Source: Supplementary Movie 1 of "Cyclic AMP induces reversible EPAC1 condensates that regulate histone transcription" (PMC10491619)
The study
The authors express fluorescently tagged EPAC1, a guanine-nucleotide exchange factor activated by cAMP, in cultured human HEK293 cells, which have been reported to lack EPAC1, and ask how the protein, especially any in the nucleus, responds to cAMP.

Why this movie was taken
It is part of the basic description of the response of EPAC1-YFP to raised cAMP. Live confocal imaging, single panel; green is EPAC1-YFP, the only marker shown. Cells are first untreated, then given forskolin (activates adenylyl cyclases) plus IBMX (blocks cAMP breakdown by phosphodiesterases), together FSK-IBMX, to raise cAMP; the stimulus is then rinsed away. The first frame carries no treatment label and the last is labelled "Rinse". The file has only 5 frames; the time between them is not given, no clock is printed, and there is no scale bar in the frames shown.

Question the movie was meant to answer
Does the distribution of EPAC1-YFP within the cell change when cAMP is raised and when the stimulus is removed, and if so, where and how?

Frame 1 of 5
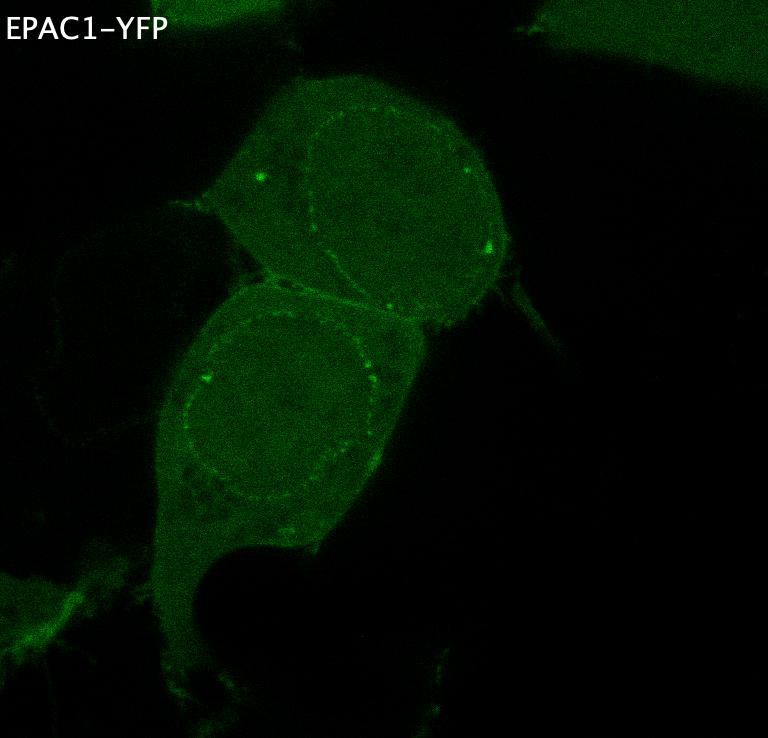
Two neighbouring HEK293 cells hold EPAC1 in its resting state, spread through cytosol and nucleus and concentrated along the nuclear envelope. EPAC1 is known from other work to be autoinhibited at low cAMP: its regulatory half covers the catalytic site. When cAMP binds, the protein opens and loads Rap GTPases with GTP, and its DEP domain can help bring it to the plasma membrane. FSK-IBMX will drive cAMP synthesis while blocking its breakdown, and the rinse will test whether any redistribution depends on continued stimulation.

Here EPAC1-YFP is as concentrated in the nucleoplasm as in the cytosol, and slightly more so in the lower cell, and neither nucleus shows obvious bright foci in its interior. Each is outlined by a beaded, interrupted rim, about a third brighter than the nucleoplasm, which fits the reported binding of EPAC1 to the nucleoporin RanBP2 at nuclear pores (PMC12226364), though no pore marker is shown. A few brighter spots sit on or near the rim and one lies in the cytoplasm; they could be local clusters or overexpression aggregates. The outer membrane is only weakly enriched; the brighter line where the cells touch may simply be two membranes side by side. Neighbouring cells range from bright to barely visible, as expected from uneven expression, so each cell is best compared with itself.

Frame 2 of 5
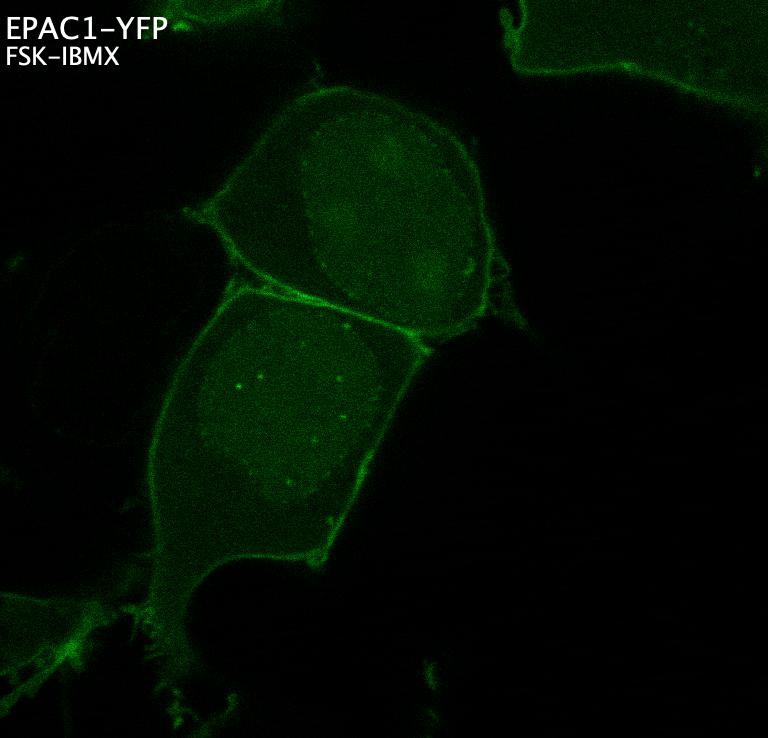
With cAMP raised, about half of the cytosolic EPAC1 signal is lost and the protein now lines the plasma membrane: both central cells, and the neighbours in view, have a sharp edge around a darkened cytoplasm. This fits cAMP opening the protein and exposing a phosphatidic acid-binding motif in its DEP domain, as known from other work (PMC12226364), which would place it beside Rap at the cell surface.

The nuclear pool largely stays behind, dimming by only about 15 to 20% while the cytosol halves. Nuclei therefore stand out because the cytosol has dimmed, and this need not mean import; exchange through the envelope is probably slower than cytosolic diffusion. The beaded rim has faded to a few faint dots, which suggests release from pore-associated sites: in other work, an EPAC activator lowers both RanBP2 binding and envelope enrichment (PMC12226364).

Inside the nuclei the protein is no longer even. The lower cell has several small foci, while the upper has a few broad, soft patches, perhaps nucleoli or other nuclear compartments; without a marker, neither is identified. A focal shift could contribute to the foci and the weaker rim, but not readily to the same membrane outline and cytosolic loss across all cells.

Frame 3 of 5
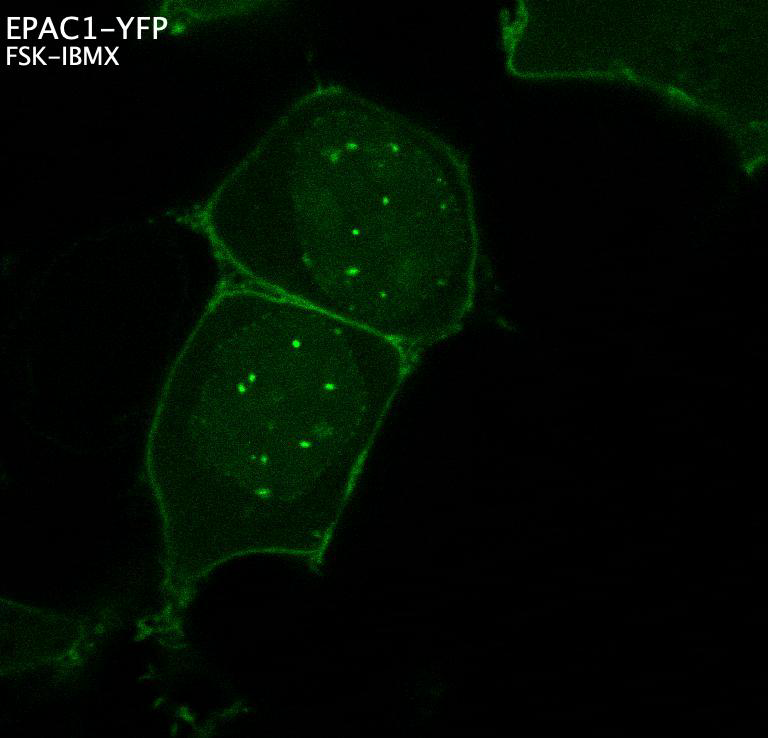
With cAMP still raised, EPAC1 is gathering into compact foci inside both nuclei, about nine clear ones in each, while its membrane recruitment has already levelled off. In the lower cell, most earlier faint foci have brightened and enlarged near their old positions, so they appear to grow from existing sites. The upper nucleus, which had only soft patches, now holds many sharp foci, and some diffuse patches remain beside them, so the two probably differ.

The foci reach roughly three to six times the brightness of the nucleoplasm, yet hold only about 5% of the nuclear EPAC1 in this optical plane, so most of the protein is still dispersed. The nucleoplasm between them has dimmed by about a tenth, but the cytosol, which has no such foci, dimmed about as much. General fading could therefore explain much of it, and it is only weak evidence that the foci draw on the local pool. The same change in two nuclei makes focal shift alone an unlikely explanation. Growth to such high local density suggests condensation or binding to a nuclear scaffold; neither is proven here. The cytosol shows no comparable foci, perhaps because the membrane has drained it or because a nuclear partner is needed.

The lower cell's tail has also narrowed and shortened, but with no untreated control this cannot be credited to cAMP.

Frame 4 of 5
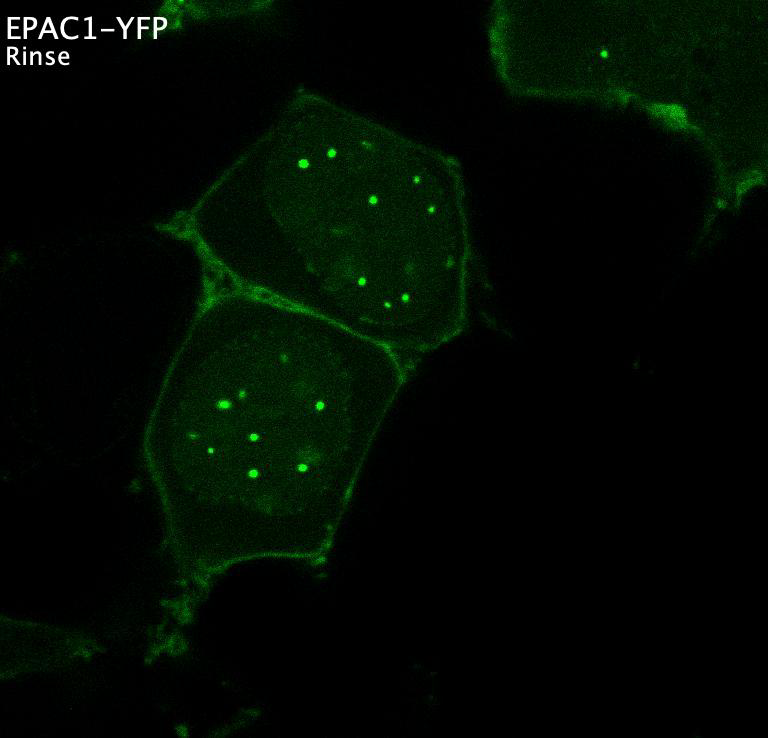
EPAC1 has not yet returned to its resting layout after the rinse: the protein still lines the plasma membrane around a dark cytosol, and its nuclear foci have grown further. The foci now hold about 10% of the nuclear EPAC1 in this plane, roughly double the earlier share, and the brightest stand at least eight times above the nucleoplasm. The membrane signal is weaker along parts of the free edges, but nucleoplasm and cytosol have dimmed about as much, so this reads as general fading rather than clear release. cAMP may still be high, since forskolin and IBMX take time to leave cells, and the foci may have grown before the rinse began.

Most foci are now rounder and brighter, though several earlier ones were stretched in the same direction, so motion during the scan may have exaggerated the change in shape. The number of clear foci has not fallen: the upper nucleus shows more and the lower about the same. A neighbouring cell also shows a bright focus, probably nuclear. In the lower nucleus some foci gained while one dimmed, and a close pair remains separate with one member larger and elongated. Further growth from dispersed EPAC1 is the simplest reading. Coarsening, with protein moving from small foci to large ones as in liquid-like condensates, could also contribute, but no fusion is seen and movement through the focal plane could mimic it.

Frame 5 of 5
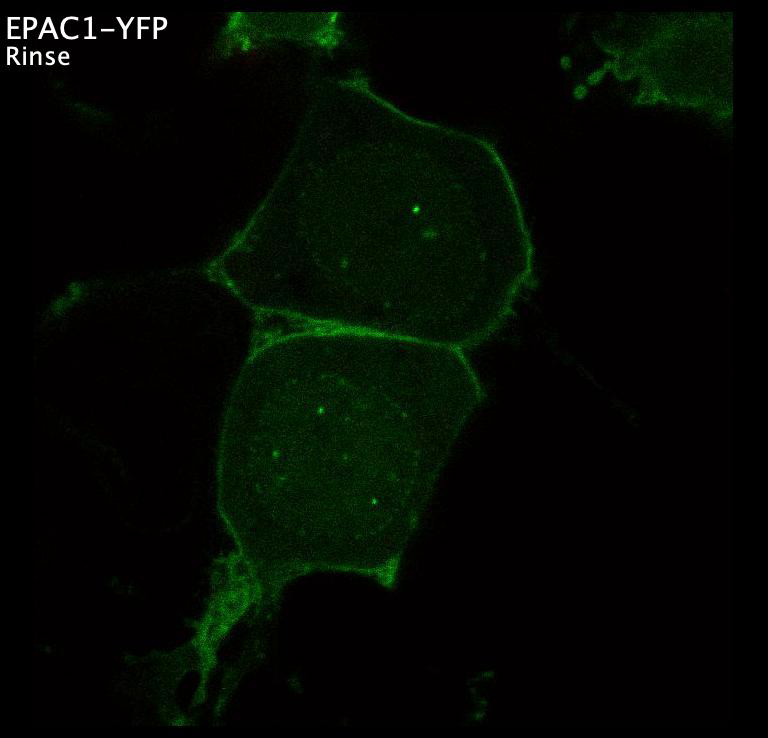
With the stimulus rinsed away, EPAC1 is leaving its nuclear foci: the central nuclei held roughly nine and thirteen clear ones, and each now keeps about three. The foci's share of nuclear EPAC1 in this plane has fallen from about 10% to 1 to 3%. Those in the lower nucleus are smaller and dimmer, while the upper nucleus still has one compact, bright focus. Falling cAMP probably lets EPAC1 close again, weakening whatever contacts hold the foci together. Loss in both nuclei argues for reversible assemblies rather than permanent aggregates. The field and probably the focal plane have shifted, so some foci may simply be out of view, and dimming of others could partly be defocus.

The nucleoplasm has not brightened to match: it is unchanged in the lower cell and dimmer in the upper, so released protein may have spread thinly or left the nucleus, or bleaching and focus may hide it. The cytosol has regained ground on the nucleus in both cells. In the lower cell it has truly brightened, to about four fifths of the nuclear level; in the upper the ratio rises only because the nucleus has dimmed. Faint beads on the nuclear envelope, never wholly lost during stimulation, are visible around the lower nucleus but remain far weaker than at rest. The plasma membrane still holds EPAC1 in both cells, so recovery there is slower or incomplete; residual cAMP or stable membrane binding could explain this.

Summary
EPAC1 senses cAMP: from other work, cAMP opens the autoinhibited protein so it can activate Rap, and its DEP domain helps it bind the plasma membrane (PMC12226364). Frame intervals are not given, so times are frame numbers; the movie's legend puts the response at about 5 minutes of treatment. At rest (frame 1), EPAC1-YFP fills cytosol and nucleoplasm about equally and beads the nuclear envelope. Under FSK-IBMX (frame 2), it lines the plasma membrane while the cytosol loses about half its signal and the beaded rim fades. Most nuclear protein stays inside, with small foci in the lower nucleus and soft patches in the upper. By frame 3 each nucleus holds about nine clear, compact foci with about 5% of its signal. Early in the rinse (frame 4), foci are brighter and hold about 10%, probably because cAMP is still high. Later (frame 5), about three remain per nucleus. The lower cell partly regains cytosolic signal, but the envelope rim stays weak and both cells keep EPAC1 at the plasma membrane.

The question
Yes, EPAC1-YFP redistributes when cAMP is raised, in two places. It moves from cytosol to plasma membrane (frame 1 to 2), and within the nucleus part of a diffuse pool gathers into foci (frames 2 and 3). After the rinse, foci first grow further (frame 4), then largely disappear (frame 5), while membrane signal remains. The movie answers clearly for the response to the stimulus but only partly for its reversal: the last frame has shifted, probably in focus too, overall signal fades, and membrane recovery is incomplete. A companion movie from the same study (Supplementary Movie 2) supports true reversal: after the rinse foci vanish, the membrane outline largely fades and the cytosol refills, and foci form again on restimulation. With few cells, no untreated control and no cAMP readout, this movie does not prove that cAMP alone drives the changes.

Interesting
First, membrane recruitment is nearly complete by frame 2, but foci mature later and are lost while membrane signal persists. The two pools may differ in cAMP exposure or binding stability. The order is fairly certain here for assembly. It is less general for disassembly: in Supplementary Movie 2 the cytosol is already refilling while foci are still being lost. Image a nuclear and a membrane cAMP sensor alongside EPAC1, with z-stacks.

Second, between frames 3 and 4 the foci's share of nuclear signal doubles and they look rounder, but their number does not fall. That favours continued growth from dispersed protein over coarsening as the main process. Liquid-like behaviour is plausible, since the authors mark fusions in another movie, but none is seen here, and scan motion and focal drift limit confidence. Fast volumetric imaging, photobleaching recovery and expression-level titration would test it.

Third, soft nuclear patches coexist with the foci, and in the lower nucleus one focus lies beside a patch (frames 3 and 4). The patches could be nucleoli, with foci forming near them or another nuclear body. Confidence is low. Co-stain for nucleolar, PML and speckle markers, and compare a cAMP-binding mutant and endogenous EPAC1 in another cell type.

